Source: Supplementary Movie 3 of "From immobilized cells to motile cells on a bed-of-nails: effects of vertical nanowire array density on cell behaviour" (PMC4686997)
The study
The authors culture L929 mouse fibroblasts on arrays of vertical gallium phosphide (GaP) nanowires, 80 nm in diameter and about 4 µm long, at densities of 0.1, 1 or 4 per µm², with flat polystyrene and flat GaP as controls. They examine migration, proliferation and morphology.

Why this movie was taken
It is one of the time-lapse movies used for tracking cells on the different substrates. The printed label gives the lowest density, 0.1 nanowires per µm² (average spacing about 3 µm). Single panel, label-free phase holographic microscopy (633 nm laser), no fluorescent marker; cells appear bright on a grey background. Green dots and lines are overlays, apparently the tracked cell centres and their paths; not every cell is marked. Images on this substrate were saved every 5 min; the printed clock (hh:mm) runs from 00:00 to 20:00. The white scale bar has no stated length; a cell is about 25 µm across.

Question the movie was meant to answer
How do fibroblasts behave, and how far if at all do they move, on a low-density nanowire array over 20 h?

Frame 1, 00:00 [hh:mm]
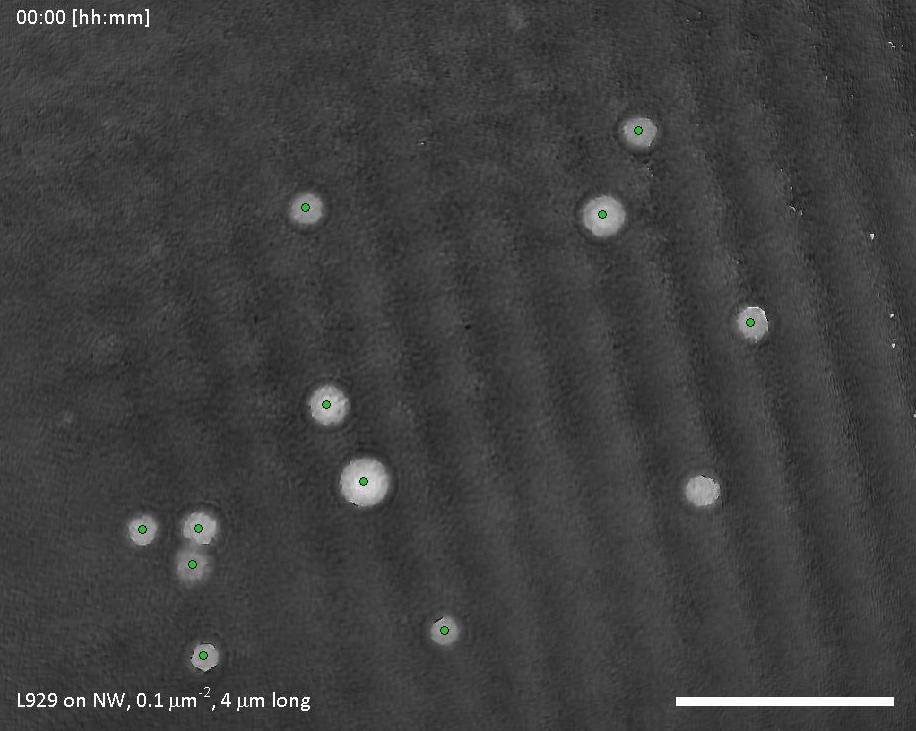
These L929 fibroblasts have not yet spread: all twelve in the field are compact, nearly circular and without visible lamellae or tails, as expected of cells that have recently settled from suspension, although the time since seeding is not given. Phase signal rises with optical thickness, so their brightness fits tall, rounded bodies. The largest, brightest cell holds more material than its neighbours, perhaps because it is later in the cell cycle or is an unresolved pair. Most cells sit alone; two touch, and the fainter of these may be thinner or at another height.

On flat surfaces, fibroblasts normally bind adsorbed matrix proteins through integrins, push out actin-driven lamellipodia, build focal adhesions and pull themselves forward with myosin while releasing the rear. Here the floor carries 4 µm-tall wires about 3 µm apart, too thin to see. A 25 µm footprint would cover roughly 50 of them, so a cell could sink between wires to the flat base, hang on the tips, or do some of both. Wires could anchor the cell and obstruct its advancing edge.

The experiment asks whether these cells can spread, divide and travel in this sparse forest. Eleven carry tracking dots, but no paths exist yet, so motility cannot be judged.

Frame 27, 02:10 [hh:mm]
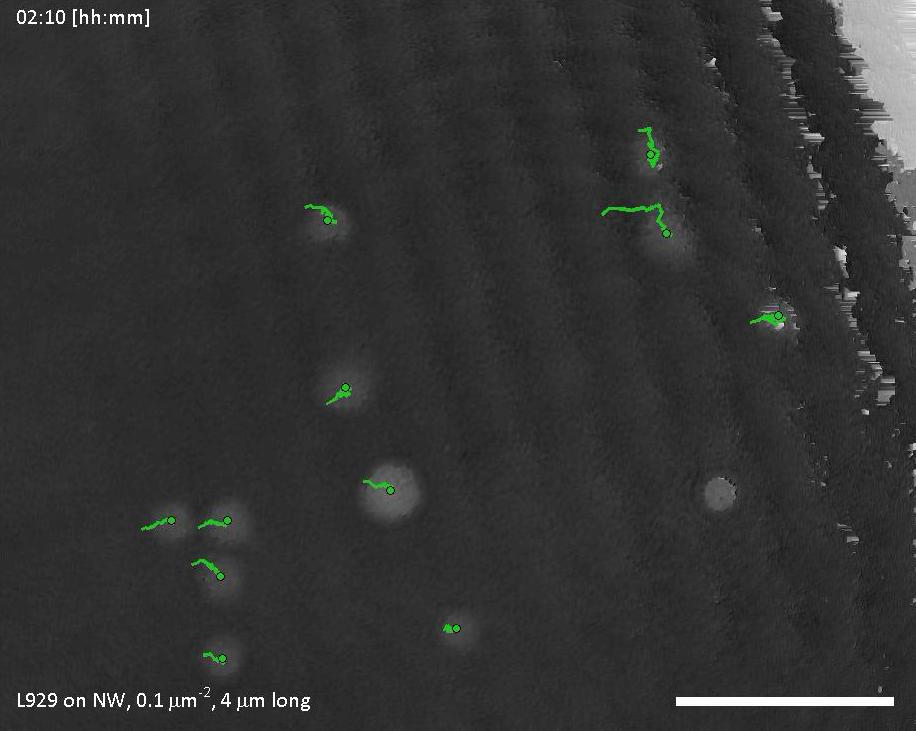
Most of these fibroblasts are starting to attach and spread, but few have really begun to travel. Their smooth, circular outlines become softer and more irregular, and by 02:05 seven of the eleven tracked cells are about a fifth wider or more than at the start, as if actin-driven protrusions were reaching the wires or the base between them. Their dimming at 02:10 itself is not evidence of thinning, because a phase error in one corner has rescaled the contrast.

The short paths overstate migration: nearly every cell, including the untracked one, shifts the same way, mostly in the first 45 minutes, which points to sample drift. Beyond that drift, one cell in the upper pair moves about a cell diameter. It comes up against its neighbour, elongates, then turns away, possibly through contact inhibition of locomotion. The sparse wires therefore do not prevent early movement.

The untracked cell stays compact and sharp-edged, perhaps poorly attached or non-viable. The largest also stays round, with no lasting increase in width, and has not divided after two hours, which makes ordinary mitotic rounding less likely.

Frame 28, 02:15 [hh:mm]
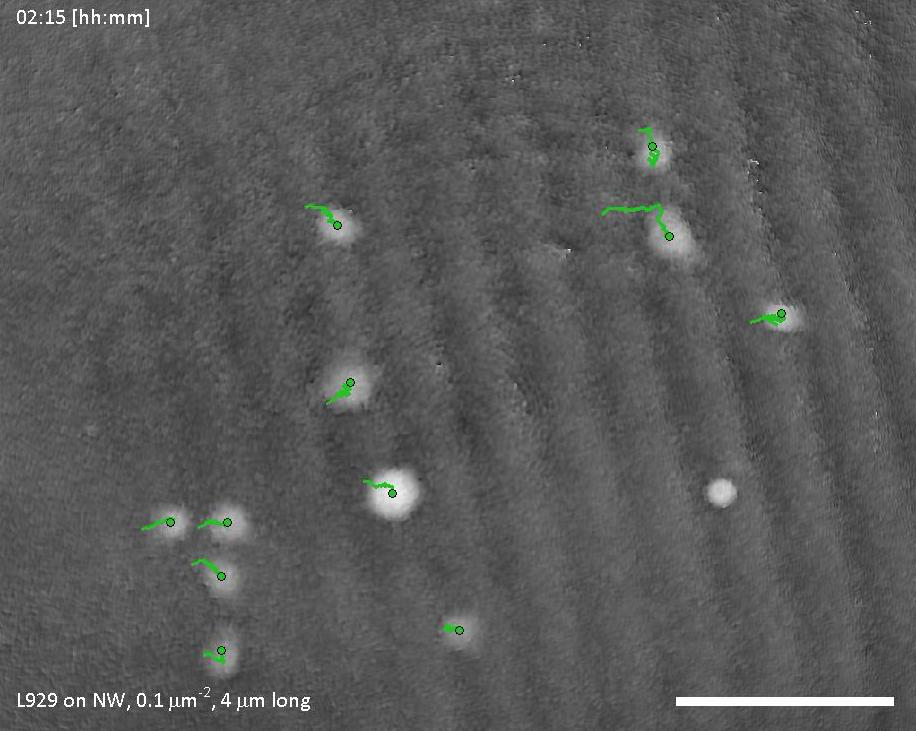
The fibroblasts hardly change in these five minutes: most shift by no more than a few micrometres, comparable to tracking jitter. Any crawling here is slow, as expected while adhesions and polarity are still forming.

With the phase error gone, the cells can be compared again. Most have soft, fading margins and lower optical thickness than the two roundest cells, which fits partial spreading, although none shows a clear broad lamella or long tail. The travelling cell of the upper pair is oval along its recent heading, away from its neighbour, consistent with early front–rear polarity. A gap remains between the two, so its turn has held so far, but this does not prove contact inhibition.

The untracked cell remains compact and sharply bounded. The largest is still round and brightest, no wider than at the start. Neither shows a division furrow.

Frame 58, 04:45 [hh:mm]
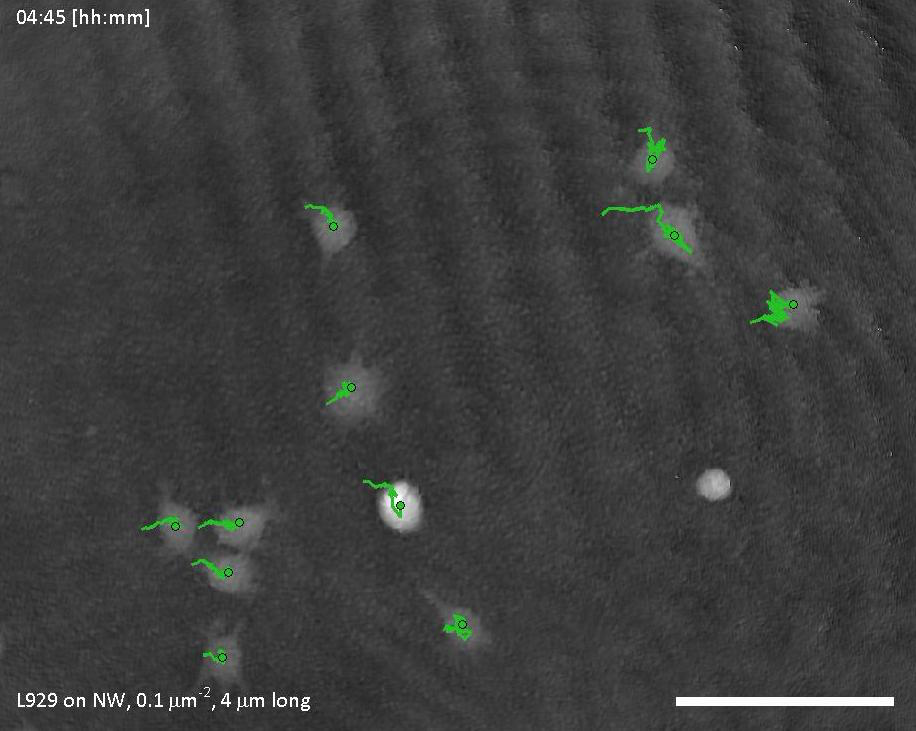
The fibroblasts are now clearly adhering and spreading, but they put their protrusions into exploring and anchoring more than into travel. Most have flattened into broader, angular bodies with thin processes, and are much fainter than the two round cells, so this dimming probably does reflect thinning. Actin-driven extensions have presumably found adhesion sites on wires, base or both; the pointed shapes suggest discrete anchors, though wires are not required for them.

The former traveller stretches a long process toward the right-hand neighbour over about 90 minutes, its tip all but meeting that cell at about 03:55. It then shortens and broadens with almost no net displacement. Its front probably failed to hold, or its rear failed to release. Its rear also comes close to the upper neighbour again, weakening my contact-inhibition reading.

The largest cell stays round until about 04:20, then becomes narrower and oval while shifting. Late attachment, a turning pair or early division could explain this; no clear furrow is resolved. The untracked cell remains round and drifts slightly, consistent with weak attachment.

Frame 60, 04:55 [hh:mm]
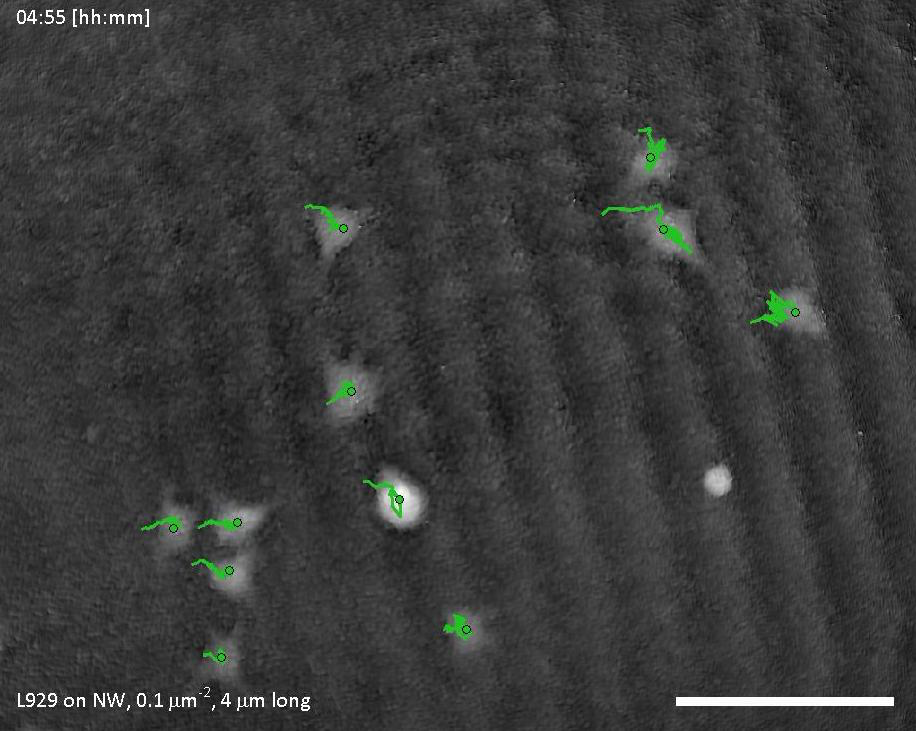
The spread fibroblasts keep remodelling their edges while their bodies stay almost in place, so they are still probing rather than migrating. Over ten minutes the upper-left cell becomes distinctly triangular, with one corner drawn out toward the right. Actin probably extends that corner, while actomyosin tension pulls the edges straight between a few firm adhesions. The cell farthest right loses its several spiky processes and ends as a smoother body with one main corner, as if most protrusions failed to hold. The former traveller's centre slips back toward its upper neighbour, but by an amount within the usual tracking jitter, so this adds little to the recoil already seen. The lower cell's long thin process is no longer visible, although the noisier background could hide it.

The largest cell is broader again, tilted and still without a furrow. Its narrowing at 04:45 was therefore transient, which weakens the early-division reading and better fits a loosely attached cell or pair changing shape or turning. The untracked cell remains round and shifts slightly, still without signs of spreading.

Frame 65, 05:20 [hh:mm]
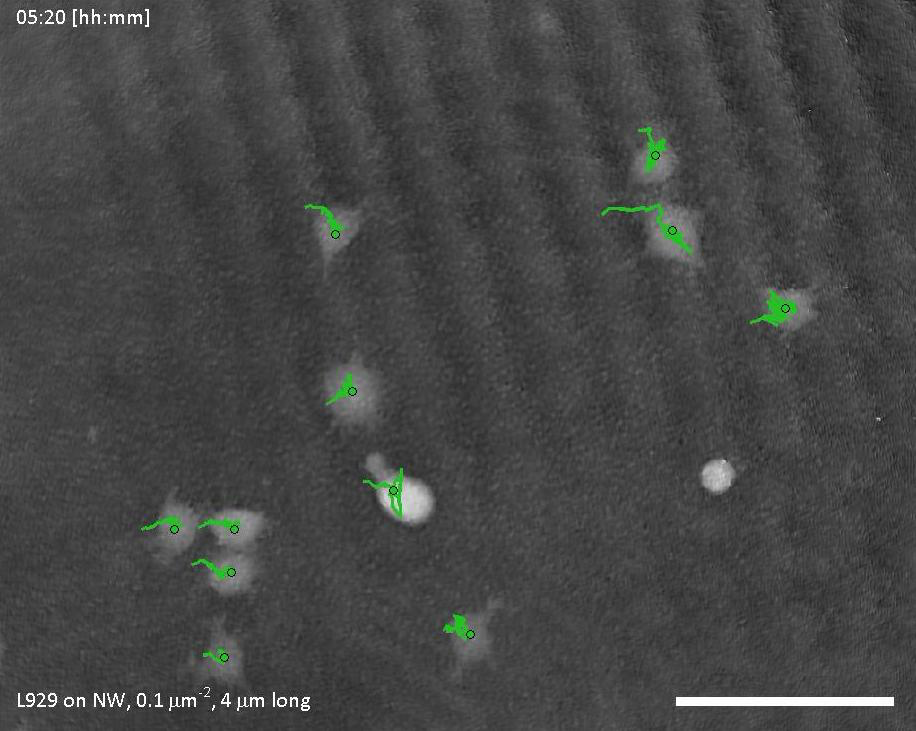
The largest cell has broken its rounded symmetry. Within five minutes it broadens and its tracked centre swings roughly half a cell diameter toward its upper neighbour. Over the next 20 minutes the bulk moves back, leaving a small, optically thinner knob joined by a neck. The knob stays nearly in place as the body withdraws, which suggests a local anchor, perhaps on wires, with cortical actomyosin pulling the body away. A large bleb or a small partner cell could look similar. The lobes are too unequal to resemble ordinary cytokinesis, so division remains unsupported, and the track's spike records shape change rather than crawling.

The spread fibroblasts continue probing with little net travel. The upper-left cell shows a longer downward tail, the former traveller becomes broader and several-cornered, and the lower right cell extends short arms. The rightmost cell regains thin spikes, so its earlier smoothing was transient. The untracked cell remains round, showing no spreading.

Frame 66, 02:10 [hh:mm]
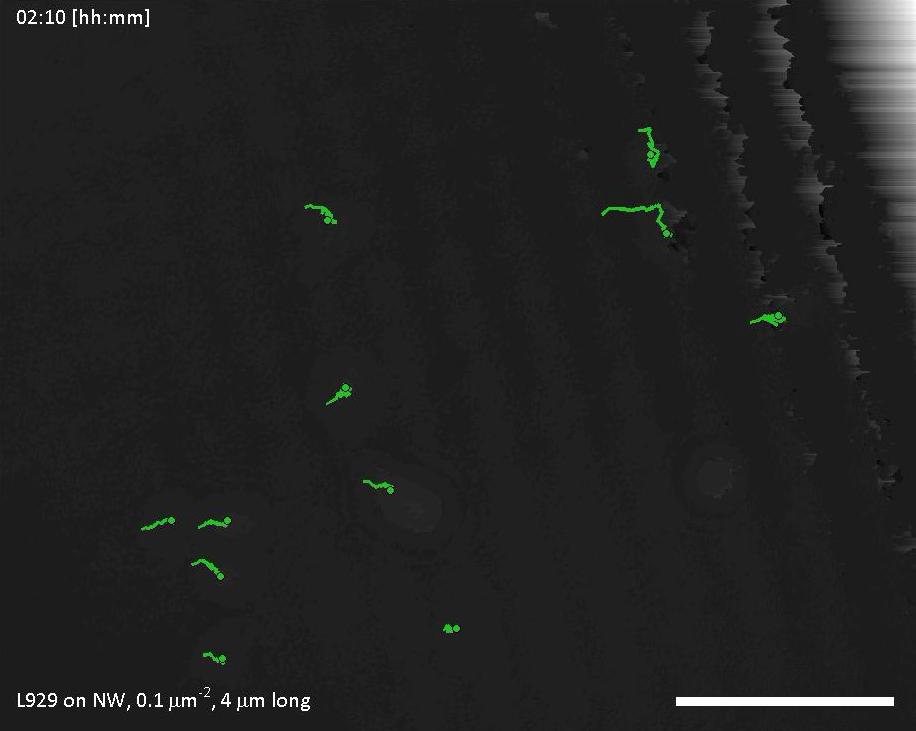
The printed clock and paths have gone back from 05:20 to 02:10, but the cell bodies have not. The largest cell, round in the image already shown for 02:10, appears here drawn out obliquely toward its upper neighbour, as at 05:20, and the untracked cell sits about half its diameter from its 02:10 position, where it was at 05:20. This is therefore probably the next image, about 05:25, carrying old labels. The fibroblasts have not lost their spread shapes; a phase error hides most of their margins. The largest cell's asymmetry has lasted at least another five minutes, but no furrow can be judged.

The old paths still allow a comparison. Much of the displacement before 02:10 was shared drift. From then to 05:20 the tracked centres end no more than about half a newly settled cell's diameter away. The former traveller had already made its long run and turn by 02:10, and its later outward reach was almost fully cancelled by recoil. The rightmost cell also mostly retraced its steps. This fits protrusions that form and pull but seldom let the cell release its rear, perhaps because of firm adhesions, with or without the wires' help.

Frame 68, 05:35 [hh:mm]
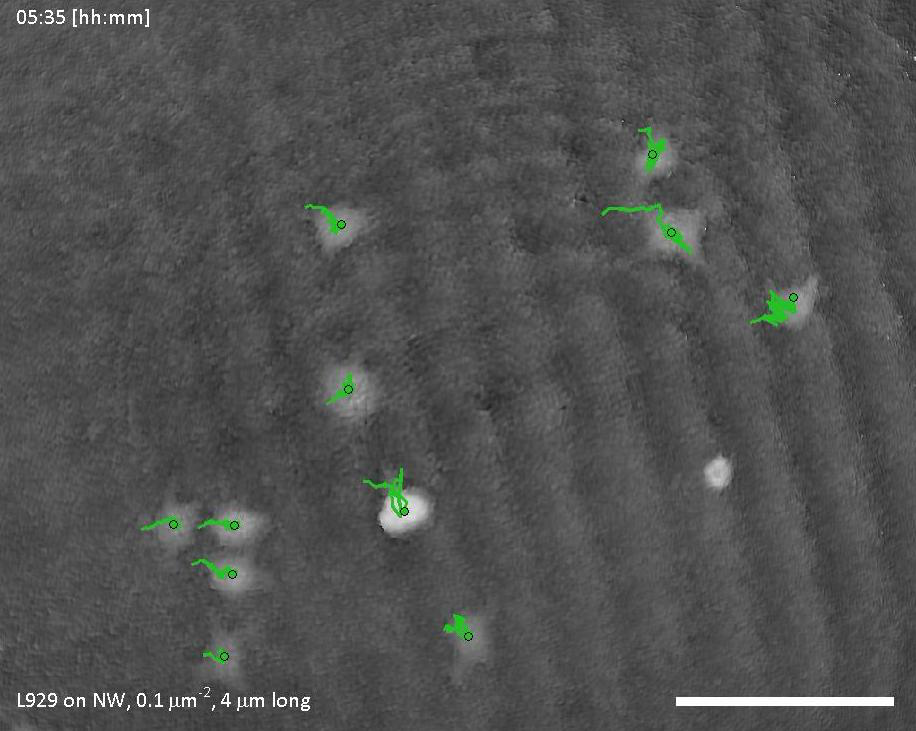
The largest cell no longer shows its knob, so its asymmetry was reversible. Continuing from 05:20, the knob and the bright body are still distinct at 05:30, though the knob is fainter. Five minutes later the body has swung about half its diameter sideways, back beneath the knob, and one tilted oval remains with at most a faint smudge above it. Cortical contraction that drives cytoplasm into a weak spot and then pulls it back would explain this, as would a loosely attached pair turning until one partner hides the other. A completed division is now still less likely, though an attempted and abandoned one could look like this, and any anchor in the knob was weak or brief, so my 05:20 case for a wire anchor loses support.

The spread cells swap protrusions within the same five minutes. The rightmost replaces its sideways arm with one upward spike, the lower right goes from star-shaped to elongated with a tail, and the leftmost pulls in its upper process. Actin is presumably still sampling directions without settling on a front. The shift of the upper-left cell's tracked centre is mostly tracking error. The untracked cell remains round.

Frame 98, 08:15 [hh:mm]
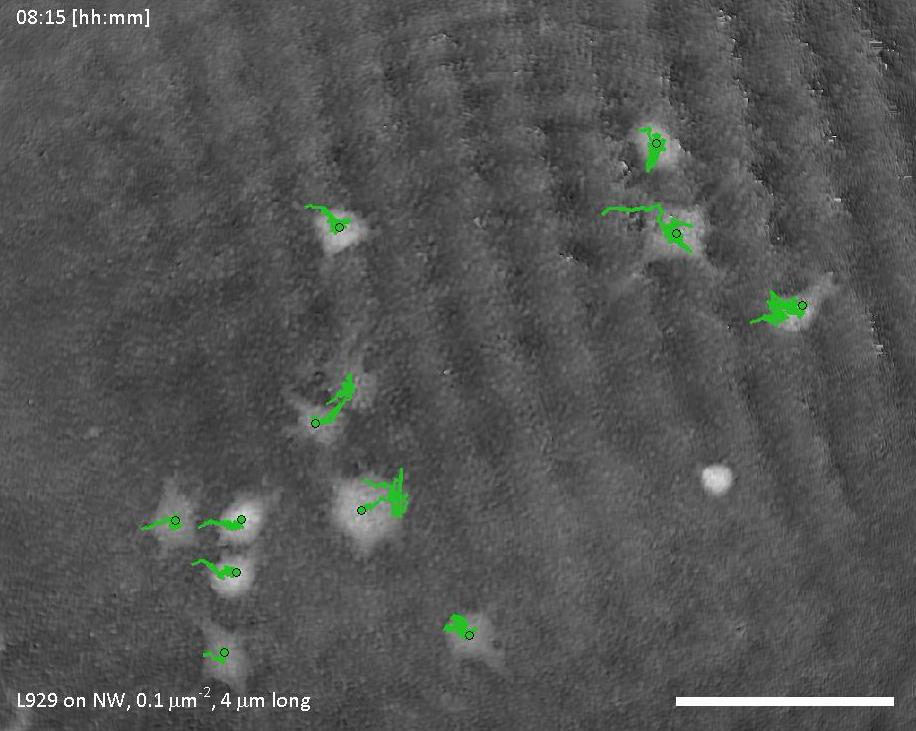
One fibroblast has divided, so the sparse wires do not block mitosis. The cell above the largest one, spread at 05:35, is compact and bright by 06:05, and by 06:30 cytokinesis has pinched it into two nearly equal lobes. This presumably reflects mitotic loosening of adhesions, cortical tension and an actomyosin ring, none of which is visible directly. The daughters respread unevenly: by 07:00 the upper one is flat and faint while its sister is still compact. Both are thin by 07:25 and sit apart by 08:15. The new track follows only the lower daughter, so its length includes separation at division as well as crawling.

The largest cell finally spreads after 06:30, broadening leftward while its right edge retreats, so its path mixes spreading with real displacement. It flattens as one body, favouring a single late-attaching cell over a pair; recovery from a failed mitosis is also possible. Elsewhere, spread cells stay nearly in place while remodelling, and the rightmost draws out a long arm. The untracked cell remains round.

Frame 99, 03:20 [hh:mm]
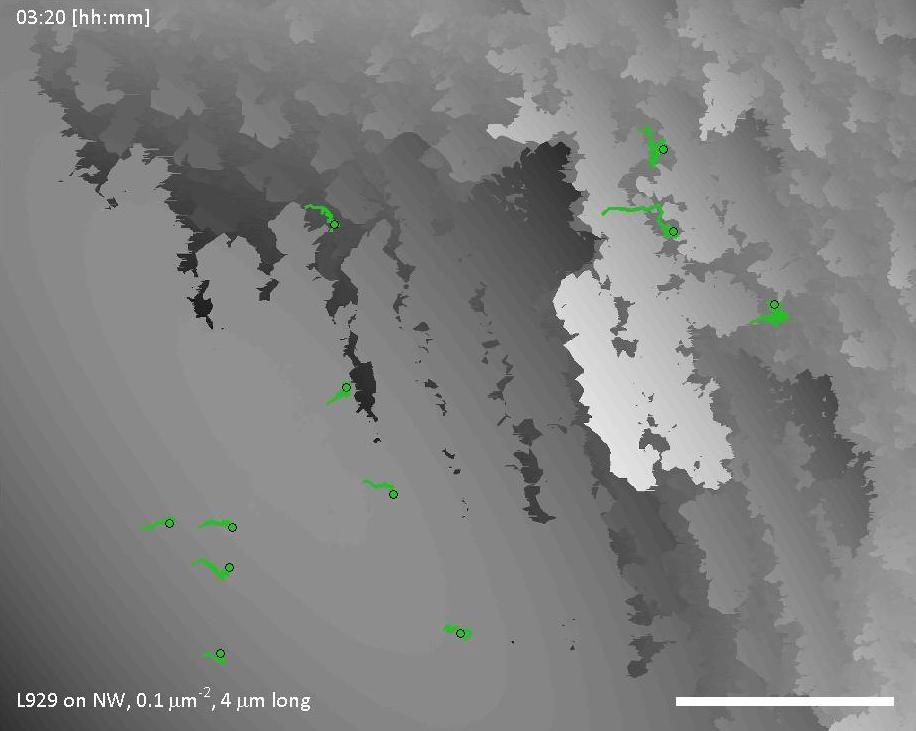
The printed clock and paths have returned from 08:15 to 03:20, but a severe phase error hides every cell body. An intact image for 03:20 was shown earlier, so this may be the next image, about 08:20, carrying old labels. Either way, the fibroblasts have not been seen to undo their division or spreading, and the jagged patches say nothing about shape.

In true order, eight of the eleven tracked centres end within about a third of a newly settled cell's diameter of their 03:20 positions five hours later. Most cells therefore remodel without going far, as expected if protrusions pull against adhesions that rarely release at the rear. The former traveller's path has no outward spike yet, although the cell was already stretched toward its right-hand neighbour by then: its front reached out well before its tracked centre moved much, and the centre's brief outward shift was later cancelled.

The three larger shifts come later: one includes division, one the largest cell's late spreading, and one is the rightmost cell's rightward shift of most of a newly settled cell's diameter, which may combine arm extension with genuine body movement.

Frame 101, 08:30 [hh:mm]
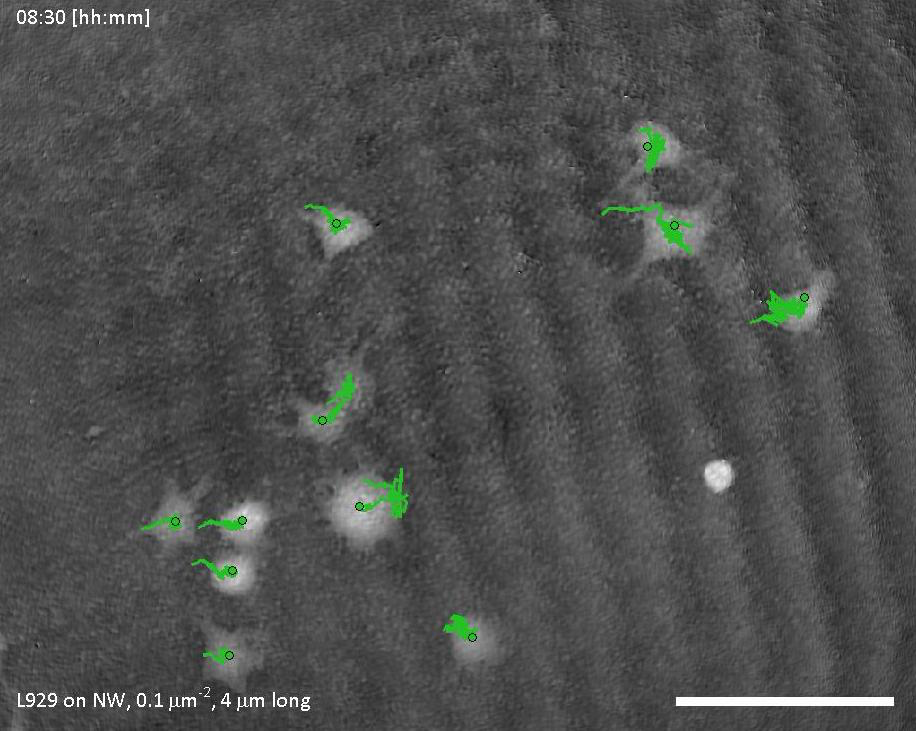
The fibroblasts are still anchored and reshaping their edges rather than travelling. This moment resumes just after 08:15, and eight of the eleven tracked centres remain within about a third of a cell diameter of their 03:20 positions. In the last five minutes, the rightmost cell becomes more elongated as its upper arm reaches outward, as actin-driven protrusion would do, but its body shifts only a few micrometres. The former traveller's centre jumps about as far as any, yet its many-cornered body stays put, so this is tracking error rather than crawling. Its thin processes reach toward the upper neighbour and away from it, probably pulling against one another.

The largest cell is now a broad, nearly circular sheet with a fine fringe, still thick at its centre. It has spread in most directions without forming a clear front, which probably explains why it is not advancing. The daughters remain apart and thin, with no sign of rounding or detachment. The untracked cell is still unspread.

